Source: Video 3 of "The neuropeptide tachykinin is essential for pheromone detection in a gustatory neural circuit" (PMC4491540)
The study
The authors ask which sensory neurons and brain circuits let male flies detect CH503, a low-volatility male pheromone that is transferred to females during mating and inhibits courtship by other males. They use behaviour tests, genetic manipulation and calcium imaging.

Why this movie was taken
Neurons expressing the ion channel ppk23 were already known to respond to other non-volatile pheromones, so the authors tested them with CH503. A live adult male is fixed to a coverslip; ppk23-Gal4 drives the calcium sensor GCaMP5 (brighter when calcium rises) in the foreleg. The view shows cell bodies and projections in tarsal segment T3. Colour codes fluorescence intensity; no key is shown, but black/blue is presumably low and yellow/red high. Spinning disk confocal, 60x objective, four 0.5 µm slices every 0.8 s, 120 frames (about 96 s). By the methods, three frames precede addition of CH503 solution (500 ng) to the bath; the moment is not marked. No scale bar or clock in the frames.

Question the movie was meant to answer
Does calcium in these neurons change after CH503 is added, and if so where and with what time course?

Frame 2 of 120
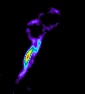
The foreleg taste neurons already stand well above the display floor here, although by the methods this frame precedes CH503. Frame 1 is entirely black, so this is either a rise within 0.8 s or cells entering view, not a safe resting level. The study's recording of Gr68a leg neurons is black for its first three frames, then lights up, so the display probably hides baseline fluorescence.

In fly legs, taste neurons sit beneath hollow bristles, each sending a dendrite toward the shaft, where molecules enter through a pore, and an axon toward the central nervous system. Other work shows two ppk23 neurons per bristle in some leg hairs, one tuned to female and one to male pheromones (PMC3967927). Excitation depolarises the cell, calcium enters, and GCaMP5 reports it.

Two cell bodies probably lie side by side here, each a dim, broken rim around a dark interior, as expected if the sensor is largely kept out of the nucleus. Their processes converge into a shared bundle, probably dendrites heading for one bristle, though axons cannot be excluded. One stretch of the bundle is the brightest part, which may reflect more sensor or overlapping processes rather than higher calcium. The test is whether CH503 raises calcium, in one cell or both, and whether projections or cell bodies respond first.

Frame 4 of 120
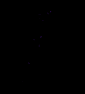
The neurons show no rise in calcium yet; GCaMP5 signal instead falls almost to nothing across both cell bodies and their bundle within two frames, about 1.6 s. The dim rims drop out first, as expected if the weakest signal crosses the display floor first, while the bundle persists for one frame in exactly the same place. Its former bright stretch, down to about an eighth, is then no stronger than the adjoining strand, which keeps about a quarter.

Falling calcium could account for much of this, since an in-place tail is what pumps and sensor unbinding would leave, though not obviously the unequal loss. A real silencing by CH503 is a weak explanation, because the drop begins by frame 3, which the methods place before addition. The leg may instead have shifted in depth, out of a stack only about 2 µm thick, perhaps as the bath was disturbed; a change in illumination or display scaling is also possible. Frame 2 may therefore hold elevated calcium or merely a better focus.

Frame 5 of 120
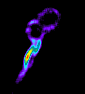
Both neurons regain strong GCaMP5 signal within one frame, about 0.8 s. This fits a calcium rise just after CH503 addition, by the methods' timing, but does not yet prove one. The sensor can brighten this fast when channels open and calcium enters. The rise is strongest in the bundle, where two processes emerge beside the nearer cell body and meet, while both cell bodies show only weak rims around dark, probably nuclear, interiors. If the bundle is dendritic, calcium may enter near the receptors; thin processes also gain concentration faster than a large soma.

The cells reappear in place, so they did not slide sideways. Uniform dimming and recovery of the light is less likely, because the stretch now brightest was not what survived in frame 4. A brief depth shift remains possible, since the layout resembles frame 2, before addition. Only signal sustained above that level would make a CH503 response convincing.

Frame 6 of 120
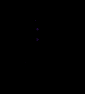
The neurons lose almost all GCaMP5 signal from both cell bodies and the bundle within one frame, about 0.8 s, so the recovery at frame 5 was not a sustained response to CH503. The loss could be calcium cleared from thin processes: in the study's recording of proboscis ppk23 neurons, a projection flashes and returns to the display floor from one frame to the next while a cell body holds steady. Speed alone therefore cannot exclude a brief calcium burst.

Here, however, both cell bodies vanish together with the processes, and no tail stays in the formerly brightest stretch as it did at frame 3. Only a few specks, barely above the display floor, remain, most overlying the nearer cell body and the base of its processes. Uniform dimming should have spared the brightest stretch longest.

A shift in depth, perhaps from leg movement or bath disturbance, fits at least as well as calcium clearance, though these specks are too few to decide. Inhibition by CH503 is unsupported, because a similar loss began by frame 3.

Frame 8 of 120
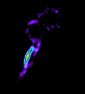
The neurons light up again together, but a new CH503 response is not the simplest reading, because strong signal has now appeared in frames 2, 5 and 8, about 2.4 s apart and starting before addition by the methods. Calcium can enter both cells and their processes within 0.8 s, yet the near-side process reaches only about two-thirds of its frame 2 level, so there is no build-up.

The two strands also recover differently. In the bundle at frame 7, only the strand on the far side was faintly visible. Its neighbour then rises from almost nothing to become the brightest structure, while the cell bodies return as weak rims. Selective calcium entry into one dendrite could do this, but strands at different depths passing through focus fit as well.

The regular return points less to an irregular bath disturbance than to rhythmic leg movement, cycling focal planes or calcium bursts in both cells, though three repeats are few. Calcium is best judged by comparing the bright frames with one another.

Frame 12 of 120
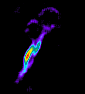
The near-side process now carries its strongest GCaMP5 signal yet, but only about a tenth above frames 2 and 5, so a calcium rise after CH503 is possible and unproven. The farther cell's process is strong again but no higher than at frame 5, and both somatic rims stay weak. If this is calcium, it is concentrated in the processes, as receptor-side entry into thin dendrites would produce.

The farther cell's process can now be followed past its neighbour into the bundle, which supports two neurons sharing one bristle. Part of this process also showed in frame 9, whereas frames 8 and 10 share a different outline, with a gap between the processes. The views therefore probably differ in depth. Within the frame 9-like view the signal climbs strongly in about 2.4 s, yet frame 10 is dimmer than frame 8, so there is no steady climb.

The three-frame rhythm I proposed fails, since bright signal returns at frames 10 and 12; less regular movement or bursting again seems likelier.

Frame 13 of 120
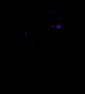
The neurons probably did not simply shut down, although GCaMP5 signal disappears from the whole projection bundle in about 0.8 s, straight from its strongest level yet. Fast calcium clearance from thin dendrites could empty the bundle, but it does not explain what remains.

What survives is the reverse of a calcium or brightness ranking. Faint patches remain on the edges of the cell bodies, which were weak before, chiefly at the base of the farther cell, and much of this signal lies just outside the outlines seen a moment earlier. Uniform dimming should have erased these first, and a cell losing calcium should not widen. A plane lying at a different depth through the somata, away from the bundle, explains this better, probably through leg movement. Frame 4 instead spared flecks of the bundle, and frame 6 mainly the nearer cell, so the dark views may differ in depth too.

The frame 12 peak was not sustained, which weakens it as a CH503 response without excluding one.

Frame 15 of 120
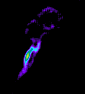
The neurons have probably come back into view rather than just fired: GCaMP5 signal recovers along the bundle in about 0.8 s. CH503-driven calcium entry through the dendrites could raise it this fast, but would not easily explain opposite changes within one cell body. At the base of the farther cell, the patch that outlasted the rest in frames 13 and 14 nearly disappears, while a weaker neighbouring patch brightens. Depth change through the soma fits better, and argues against simple recovery of the illumination.

The processes were already faintly visible in frame 14, with the later peak barely detectable. That peak now stands well above both somatic rims, while the neighbouring strand is weak again, so its intermediate level in frame 12 did not persist. This view shows both the farther cell's process and the gap between the processes, so my division into two distinct views was too strict. A sustained CH503 response is still not established.

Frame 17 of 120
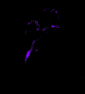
The neurons show bundle signal that holds for about 0.8 s and then mostly collapses, but calcium clearance alone does not explain the pattern. In frame 16 the bundle's peak and the farther cell's process brighten slightly while both somatic rims fade. By frame 17 the bundle has plunged, yet the nearer cell's rim returns along the side facing its neighbour and the patch at the farther cell's base persists.

Unlike frames 6 and 13, this drop leaves a clear residue in the formerly brightest stretch, so some real calcium decay, with GCaMP5 slowly unbinding, is possible here. The processes lose signal unequally, though: the farther cell's, strong a moment earlier, shrinks to a fleck, while a dimmer strand leading toward the nearer cell survives. Faster clearance in one neuron could do that, but it would not readily restore the neighbour's rim. A depth shift still fits better, and a sustained CH503 response remains unproven.

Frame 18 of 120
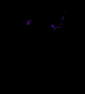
The neurons' projections go dark while parts of both cell bodies stay visible, so calcium clearance alone is again a poor explanation. The bundle stretch that was still brightest at frame 17 is gone about 0.8 s later, yet a weaker patch on the nearer cell's shoulder, away from its neighbour, persists with little loss. The rest of that cell's rim vanishes.

The farther cell keeps its basal patch, dimmer and now with a short fork, and faint fragments appear along its outer side, mostly beyond the edge seen before. Calcium can change a soma's brightness but should not move its outline this fast; a section at another depth could, although these fragments are near the display floor.

I allowed that the frame 17 residue might be a decaying calcium signal. Two successive losses could fit that, but the new soma signal makes a depth shift likelier. Neither excitation nor silencing by CH503 is established.

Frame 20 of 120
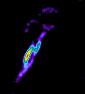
The neurons' projections return almost in full in about 0.8 s, with the sensor strongest in the near-side strand. CH503-driven calcium entry could brighten the bundle this fast, but the somata again argue for a depth change. At frame 19 the nearer cell's outer rim lengthens while the farther cell nearly vanishes, and just a fleck marks the bundle. At frame 20 the nearer rim breaks up and the farther cell regains its base and gains a cap at its far end. That base now lies closer to its neighbour than at frame 18, whereas the nearer cell's shoulder hardly moves, so sideways sliding of the whole leg cannot account for it.

The anatomy is clearer: the two strands enclose a narrow gap, rejoin and taper away from the somata. If dendritic, the thick, bright stretch may be an inner segment narrowing toward the cilium, where receptors are expected. Its brightness could then partly reflect cytoplasm and sensor content, not calcium alone. A sustained CH503 response remains unproven.

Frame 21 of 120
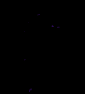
The neurons again gave no lasting calcium rise: nearly all GCaMP5 signal leaves both cells and their projections within about 0.8 s. CH503, once in the bath, should persist, so receptor-driven calcium entry would be expected either to outlast one frame or to recur as separate bursts. Short bursts cannot be excluded by speed alone. Here the near-side strand's peak vanishes, and only a dim fleck remains at the strand's end away from the somata. Uniform dimming should have spared the peak longest, so a depth shift fits better than silencing.

The other flecks lie on the nearer cell's outer rim and around the farther cell, including its base, with one of similar strength well away from both neurons. This view is too dark to read single flecks. The fuller dark views at frames 13, 18 and 19 are more informative: signal there clusters just outside the bright-view outlines of the cells, with almost none elsewhere, so it reports real somata cut at another depth rather than noise.

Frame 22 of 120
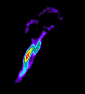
The paired neurons are again fully visible within about 0.8 s, but this does not look like CH503 switching them on from silence. Calcium entry could brighten thin dendrites this fast, yet the somatic rims around their dark, probably nuclear, interiors return with them, as expected if cells at ordinary calcium levels re-enter focus.

Frame 21's flecks nearly all fall on the rims, the farther cell's base or the bundle now seen, so the leg barely slid sideways. The peak had lost far more than the rims, so uniform dimming remains a poor fit.

Signal peaks in the strand that probably belongs to the nearer cell and is slightly stronger than in any earlier view, about 15% above frame 2. The farther cell's process is intermediate where they meet and weak beyond. Unequal calcium is possible, but so are unequal depth and sensor content; a sustained response remains unproven.

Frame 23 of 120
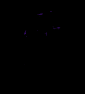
The neurons lose almost all GCaMP5 signal within about 0.8 s, but their calcium probably changed less than this suggests. Full signal at frames 20 and 22 has now twice been followed by near-darkness. Repeated short calcium bursts, each cleared before the next frame, could produce this timing in thin dendrites; both cell bodies would have to burst and clear with them every time, which is harder to explain.

The residue again does not follow earlier brightness. The bundle's peak is lost, leaving at most one barely detectable fleck farther along the strand, yet dim pieces persist on both somatic rims and where the farther cell's process begins. On that cell's underside, signal now extends outward to a spot where almost none showed at frame 22. A section at another depth explains this small local gain better than silencing or uniform dimming, though it lies near the display floor. CH503 still has no demonstrated sustained effect here.

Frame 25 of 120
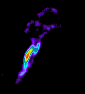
The paired neurons return to nearly their frame 22 pattern, so this is probably a repeated view rather than a new calcium response to CH503. At frame 24 the nearer cell's outer rim forms a dim but longer arc, while the farther cell and bundle nearly vanish. About 0.8 s later, that rim breaks into patches and part of its lower flank is lost, even as the farther cell's cap and base and the whole bundle recover. Calcium entry would not readily brighten the processes while redrawing one soma's outline.

The same order appeared at frames 18 to 20, which suggests repeated passage through similar depths. I dismissed a rhythm too completely when the three-frame one failed: bright views at 5, 10, 15, 20 and 25 suggest a cycle of about 4 s, from leg movement or focal-plane cycling, although 8 and 16 do not fit.

The peak again lies in the near-side strand, with the farther process weaker. Unequal calcium remains possible, but no sustained rise is established.

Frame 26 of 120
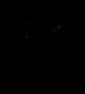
The neurons probably did not simply clear their calcium this time either, although GCaMP5 signal from the whole projection bundle collapses within about 0.8 s, leaving one dim fleck and a fainter one in the near-side strand where its peak was.

Both somata instead show faint signal where frame 25 had almost none: along the nearer cell's lower outer flank, below the farther cell's base, and in a broken line beyond that cell's outer edge. Neither silencing by CH503 nor uniform dimming would add signal there; a section through a wider part of each soma would. Similar signal beyond the farther cell at frame 18 and on its underside at frame 23 makes this credible, though it is near the display floor.

Darkness directly after a bright frame also matches frames 6 and 21, fitting the tentative 4 s cycle, with frame 16 an exception. A sustained CH503 response remains unproven.

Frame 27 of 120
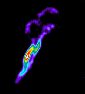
The near-side process reaches its strongest GCaMP5 signal so far, about a third above frame 2, as the projections refill within about 0.8 s. Its core now touches the top of the display scale, so any further rise there would be hidden. A modest calcium rise about 20 s into the recording is therefore possible, but the farther cell's process gains little over frame 5, and one frame cannot show that the rise lasts.

The refilling itself is probably not fresh excitation by CH503: both cells return in nearly their frame 22 pattern while part of the farther soma loses signal. The patch beyond its base, the strongest residue at frame 26, almost disappears, as does the broken line outside its edge, so the visible outline draws inward. Calcium entry would not do this; a section back at the earlier depth would.

Bright pairs at frames 10 and 12, 20 and 22, and now 25 and 27 suggest two bright views per roughly 4 s cycle, although the pairing is less clean around frames 5 and 15.

A thin neck now joins the nearer soma to the near-side strand, supporting its assignment to that cell, although the farther process touches it at the junction.

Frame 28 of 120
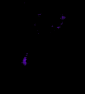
The neurons probably did not shut down, because the farther soma gains signal while the projections lose theirs. Within about 0.8 s a faint broken arc, ending in a distinct patch, appears along and beyond its outer edge, where frame 27 had almost nothing. Neither silencing by CH503 nor uniform dimming would extend a cell's outline; a section at another depth would, although this signal is weak.

Unlike frames 23 and 26, the probable nearer cell's strand keeps a short segment, now the strongest structure. Some lingering calcium or sensor-bound calcium there is possible. But the segment lies mostly just past the former peak, toward the taper, while only two flecks remain near the peak itself, so a tilted strand leaving focus unevenly fits better than simple decay.

Dark views with farther-cell residue at frames 13, 18, 23 and 28 strengthen the roughly 4 s cycle, although bright frame 8 does not fit. A sustained CH503 response remains unproven.

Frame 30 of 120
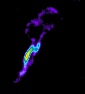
The neurons probably come back into the same optical section rather than start a new response to CH503. GCaMP5 signal refills both cells and their bundle within about 0.8 s, matching the proposed cycle of roughly 4 s, which predicted a bright view here. Rhythmic calcium bursts could keep such time, but the farther cell's outer arc, still present at frame 29, shrinks to flecks as its cap and base brighten; calcium should not redraw one soma that way.

The approach also repeats: at frame 29 the nearer cell's outer rim strengthens, as at 19 and 24, although the farther cell persists better this time. In the near-side strand, the residue shifts back over the peak without brightening, so there is no gradual calcium build-up. Faster leg movement sampled every 0.8 s could mimic a slow cycle.

The shared taper now extends well away from the somata, supporting two dendrites converging on one bristle. Its peak looks short of the scale's presumed top, so clipping is less of a concern here; a sustained rise remains unproven.

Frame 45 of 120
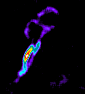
The nearer cell's probable dendrite may now hold more calcium, because its GCaMP5 signal has risen in bright and dark views alike. In dark views it was close to nothing until frame 27, then climbs through frames 33, 35 and 37 to hold at roughly a tenth of the bright level. In bright views it peaks near frames 34 to 40, about 30 to 40% above frame 2, and by frame 45 its core is again at the top of the display scale. The nearer cell's outer flank and the farther cell's cap roughly double, while the farther process does not gain. Receptor-side entry into a thin process could do this; a slow drift toward better focus remains possible.

A separate, partly ring-like structure away from both cells appears by frame 32, peaks at frame 39 and has nearly faded by 45, together with a second patch at the field's edge. It stays lit through dark views of the pair, so the illumination is not what flashes. It may be another ppk23 neuron with a slow calcium transient, or tissue moving through focus, which the simultaneous second patch makes likelier.

My 4 s cycle fails: bright views return every two or three frames, about 2 s on average. A CH503 response is more plausible, still unproven.

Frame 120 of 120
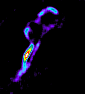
Both neurons show slowly rising signal in parts of their cell bodies, the best candidate here for a lasting response to CH503. From frame 45 to 120, GCaMP5 signal in bright views more than doubles in the nearer cell's outer flank and the farther cell's cap, clearly by frame 72 and highest near frames 102 to 104. Dark views rise too, in both those rims and the near-side process, so better-matched bright frames are not the cause. The near-side peak often sits at the top of the display, which hides further gain. The study's proboscis recording of ppk23 neurons also shows cell bodies climbing slowly.

The alternation continues to the end, about every 2 s, and now its dark phase is readable: the cell outlines lie farther out, the farther cell's outer edge brightens while everything else dims, and the near-side process shifts slightly to its outer side. Calcium would not move outlines, so repeated leg movement or depth change explains much of the flashing; calcium bursts in the projections may add to it.

The gain is uneven. The farther cell's base does not rise, and its process is weaker on average than before frame 30, fluctuating from one bright view to the next, with frame 120 among its low points. Adaptation or slow drift in depth could do this, so a CH503 response is likelier but unproven. The separate structure is gone.

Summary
Foreleg taste neurons send dendrites into hollow bristles; pheromone binding there depolarises the cell, calcium enters, and GCaMP5 reports it. Other work shows that ppk23 neurons can be paired within a bristle, one tuned to female and one to male pheromones (PMC3967927). Here two somata with dark, probably nuclear, interiors send processes into a shared, tapering bundle, probably dendrites.

Frame 1 is entirely black, so the display probably hides baseline; at frame 2 (about 1 s), before addition by the methods, the near-side process is already bright. Bright and dark views then alternate throughout the movie, about every 2 s on average. In dark views signal falls just outside the somata's bright-view outlines and the near-side process sits slightly to one side, so repeated leg movement or depth change explains much of the flashing.

Beneath it lies a slow rise. The near-side process is a third above frame 2 by frame 27 (21 s) and no longer goes dark after about frame 33 (26 s). The nearer cell's outer flank and the farther cell's cap climb through frame 72 (57 s) to a maximum near frame 103 (82 s), and stay high to the end.

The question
This movie answers partly. The fast flashes cannot be assigned to CH503: they begin by frame 2 and come with shifting outlines. Their speed alone does not exclude calcium bursts, since the study's proboscis ppk23 neurons show projection flashes lasting one or two frames without flashing of a neighbouring cell body.

The best candidate is tonic: signal rises in bright and dark views alike, in the near-side process from about 20 to 30 s and more gradually in parts of both somata. The process seems to lead, but its peak saturates and the somata already gain by 35 s. Gr68a leg neurons in the same study also rise slowly and stay high, without flashing.

However, the farther cell's process weakens on average and its base does not rise, so slow drift or tilt may contribute. No solvent control is shown.

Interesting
1. The near-side process stays brighter than its neighbour in full views, including frame 2. The paired neurons may differ in calcium, or merely in sensor content, thickness or depth. I am confident of the difference, not its cause. Co-expressing a calcium-insensitive red protein, then applying male and female pheromones separately, would test it.

2. Soma signal rises several-fold in both phases of the flashing while the farther process loses nearly half of its early bright-view level. Calcium might build up in the somata as one dendrite adapts; drift in depth is the main rival. My confidence in a calcium rise is moderate, in adaptation low. Motion-corrected, deeper stacks with solvent controls and ppk23 mutants would separate these.

3. A partly ring-like structure away from the pair appears by frame 32, peaks at 39, has nearly faded by 45 and is then gone. It does not flash with the pair, which argues against flickering illumination. It may be another ppk23 neuron with a transient lasting roughly 10 s, but a second patch at the field's edge brightens with it, which favours tissue passing through focus. My confidence in a calcium event is low. A nuclear marker and a wider volume would show whether it is a cell that repeats this response.

